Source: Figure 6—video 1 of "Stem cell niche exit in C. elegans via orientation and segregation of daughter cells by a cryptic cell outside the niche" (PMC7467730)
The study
The authors tag somatic gonad and germ cell structures with fluorescent proteins and film the distal gonad of living, lightly anaesthetised adult hermaphrodites, to ask how germ cells relate to the distal tip cell (DTC, the stem cell niche) and to the gonadal sheath cell Sh1.

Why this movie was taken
It is part of the analysis of mitotic spindles in germ cells. No RNAi or other perturbation is described. Yellow: DTC membrane (lag-2p::mTagBFP::PLCδPH). Cyan: both Sh1 (mKate2::INX-8) and germ cell nuclei (H2B::mCherry), which share one colour; nuclei are the round bodies. Magenta: beta-tubulin::GFP, marking spindles. The arrow marks the dividing germ cell of interest. Single panel; each image is a maximum projection of 0.25 µm confocal slices through the superficial 5 µm of the gonad. Images were taken every 5 min, with about five distinct time points, each held for many video frames. 1000x magnification; no clock or scale bar is visible in the frames supplied.

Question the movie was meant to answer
How does the spindle of this germ cell lie relative to the neighbouring somatic cells, and where are its daughters afterwards?

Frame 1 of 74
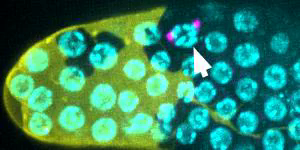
The distal gonad pairs a stem cell niche with the germ cells it maintains. The DTC caps the blind end and, as known from other work, presents Notch ligands that activate GLP-1 in the germ cells it touches, keeping them undifferentiated; germ cells that move out of contact lose that signal and eventually enter meiosis. Sh1 covers germ cells on the proximal side. A division at the border could therefore place its daughters in different somatic surroundings, and spindle orientation may decide whether it does.

Here DTC membrane spreads over most distal germ cells but leaves uncovered gaps, has an irregular proximal edge, and sends a thin process between more proximal germ cells. Sh1 probably contributes the weak haze beyond that edge, though its boundary is hard to place because it shares a channel with the histone-labelled nuclei.

The marked germ cell, just proximal to the DTC edge, has entered mitosis: beta-tubulin is concentrated at two poles on opposite sides of clumped, condensed chromosomes. They have not formed a tight plate, so the cell is probably in late prophase or prometaphase. One pole faces the DTC edge and the other points away, so the spindle currently lies roughly across the border. No other germ cell in view shows a clear spindle.

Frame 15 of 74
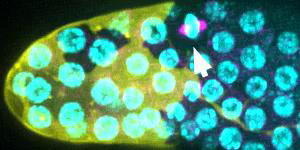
The marked germ cell has reached metaphase: its chromosomes, clumped before, have congressed into a compact H2B plate midway between the two spindle poles and seen edge-on. Beta-tubulin now spreads from the poles toward the plate, as expected once microtubules capture kinetochores and balance the pull from both sides. The poles also sit closer together. In earlier work on these germ cells, the spindle shortens after nuclear envelope breakdown, then holds its length until the checkpoint is satisfied, so the first frame was probably late prophase to early prometaphase.

The spindle has turned only slightly, bringing its axis closer to the distal-proximal axis, with one pole still facing the DTC edge and the plate roughly parallel to that edge. The cell lies in a dark gap, with weak haze, probably Sh1, beginning near its proximal pole. The DTC edge and neighbouring nuclei shifted along with it, so the cell has not migrated. Anaphase along this axis would place one daughter nearer the DTC and the other nearer Sh1.

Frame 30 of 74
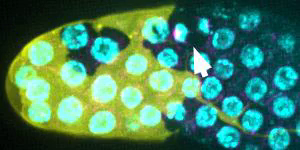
The marked germ cell has passed the spindle checkpoint and separated its sister chromatids: the single metaphase plate is now two compact H2B masses, each smaller than an interphase nucleus, so this is late anaphase or early telophase. Beta-tubulin sits on their outer faces, and these poles lie about 1.4 nuclear diameters apart, up from about 0.9 at metaphase, so the spindle itself has elongated (anaphase B) as well as drawing chromatids poleward. Probably separase cut cohesin once the checkpoint was satisfied; these events fit within one sampling interval, about 5 min.

The chromosomes separated along nearly the metaphase axis. The distal set now lies just beyond the DTC edge and the proximal set nearer the probable Sh1 haze, where beaded signal beside it may be INX-8 clusters in Sh1 membrane; neither set appears under DTC membrane. Cytokinesis cannot be judged without a germ cell membrane marker.

The proximal pole and chromatin look much weaker than the distal ones. Neighbouring proximal nuclei have dimmed too, while DTC signal covers distal nuclei more strongly, so the superficial projection has probably shifted in depth. Neither an unequal spindle nor an expanding niche cell follows from this.

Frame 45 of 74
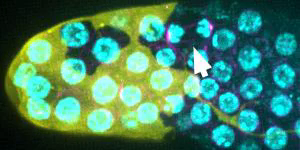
The marked germ cell is now in telophase, its daughters rebuilding nuclei in separate places. Both H2B masses have grown and become lobed, as expected when chromosomes decondense and nuclear envelopes reform, though no envelope marker shows this directly. They have also moved farther apart, from about 1.0 to 1.3 nuclear diameters between centres, so late elongation continued after the previous time point. Beta-tubulin hugs their outer faces, probably at the centrosomes, and the proximal pole is clear again. Faint strands between the masses may be remnants of the central spindle. Cytokinesis itself remains unseen.

The division axis still runs distal-proximal. The distal daughter's chromatin lies about a quarter of a nuclear diameter from the nearest DTC edge, beside a nucleus the DTC only partly covers, while the proximal one sits just over a nuclear diameter farther out, nearer the probable Sh1 haze. Their somatic surroundings probably differ, but this does not show that their Notch signalling or fate does.

Among the DTC-covered germ cells, beta-tubulin forms two new foci, one against a nucleus and one in the space between nuclei nearer the tip. They could be maturing centrosomes, or structures brought into the superficial projection.

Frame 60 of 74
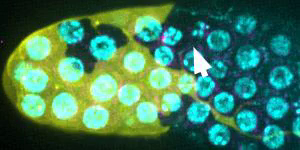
The marked division is ending: the germ cell has largely dismantled its spindle, and the daughters are returning toward interphase. Beta-tubulin has lost its broad polar caps, leaving a compact focus on the distal daughter's DTC-facing side, probably its centrosome shrinking as mitotic kinase activity falls and pericentriolar material disperses. The distal H2B mass is rounder, with separate lobes, consistent with continued decondensation.

The proximal daughter looks dimmer and broken into spots. It has probably slipped partly below the superficial projection: neighbouring proximal nuclei have dimmed and DTC signal again covers more of the distal nuclei, the same combination seen at 10 min, when this chromatin also looked weak. Lobed, spotted chromatin is also what reforming daughter nuclei show in other germ cell divisions, so cell death is unlikely, though not excluded.

Their spacing is essentially unchanged, so spindle-driven separation has stopped. The distal daughter remains beside the DTC edge and the proximal one farther out toward probable Sh1, so the distal-proximal spindle axis has carried through to their positions.

Of the two beta-tubulin foci among DTC-covered cells, the one between nuclei is gone, but the one against a nucleus persists, dimmer. That nucleus still looks interphase-like, so a centrosome remains possible but there is no sign that the cell is entering mitosis.

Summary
The DTC caps the distal gonad and, as known from other work, keeps the germ cells it touches undifferentiated through GLP-1/Notch, while Sh1 covers germ cells farther proximal. Over about 20 min (five time points, 5 min apart), one germ cell just proximal to the DTC edge went through most of mitosis. At 0 min its chromosomes were condensed but unaligned between two beta-tubulin-rich poles. By 5 min they formed a metaphase plate between closer poles. By 10 min the sister chromatids had separated and the spindle had elongated. By 15 min the daughters were in telophase, farther apart and with enlarging, lobed chromatin. By 20 min the spindle was largely gone, leaving a tubulin focus on the distal daughter, while the proximal daughter looked dim and broken up. In nuclear diameters, pole spacing ran about 1.2, 0.9, 1.4 and 1.9 over the first four time points. The spindle turned only about 12 degrees early on, then held an axis within about 15 degrees of distal-proximal. The DTC kept its overall form, and no other germ cell in view made a clear spindle.

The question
The movie answers this partly. The spindle lay roughly across the DTC border, with one pole toward the DTC and the other toward probable Sh1 (frames 1 and 15). The chromatids separated along that axis (frame 30), leaving one daughter close beside the DTC edge and its sister just over a nuclear diameter proximal (frames 45 and 60). The daughters' relation to the DTC is therefore fairly clear, although neither nucleus lies visibly under DTC membrane. Their relation to Sh1 is less clear: its haze is weak, shares a channel with the nuclei, and fades in the dark gap around the cell, although haze and beaded signal beside the proximal daughter suggest Sh1 lies nearby. Actual contacts, completed cytokinesis and fate are not shown, and one division cannot establish an orientation bias. The Sh1 marker also needs care: one later study found that mKate2::INX-8 itself shifts Sh1 distally and that Sh1 position does not set the stem cell border (PMC9473689), while another supports a distal Sh1 with other tagged proteins (PMC9467509).

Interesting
1. The distal pole shows much more beta-tubulin than the proximal one at 10 and 20 min, but the poles are nearly equal at 5 min and the proximal pole is clear again at 15 min. Neighbouring proximal nuclei dim at the same two time points, so changing depth in the shallow projection is the likelier cause; a centrosome difference is not excluded (low confidence). Full-depth imaging of a PCM marker such as SPD-5, with centriole age labelling, would test this.

2. Several germ cells sit in stable gaps in DTC membrane, with nuclei resembling their covered neighbours (the gaps are fairly certain; their meaning is not). These cells may touch the DTC below the projection, since short DTC processes intercalate between germ cells (PMC3929564), or retain Notch output through brief loss of contact. Full-depth membrane imaging with a SYGL-1 reporter would distinguish these.

3. The proximal daughter's chromatin ends as separate spots, while its sister looks more compact. Partial loss from the imaged depth, on top of normal lobed nuclear reassembly, is the likeliest cause; uneven reassembly or cell death is less likely (moderate confidence). Deeper, longer imaging with a nuclear envelope marker and a CED-1 engulfment reporter would separate them.

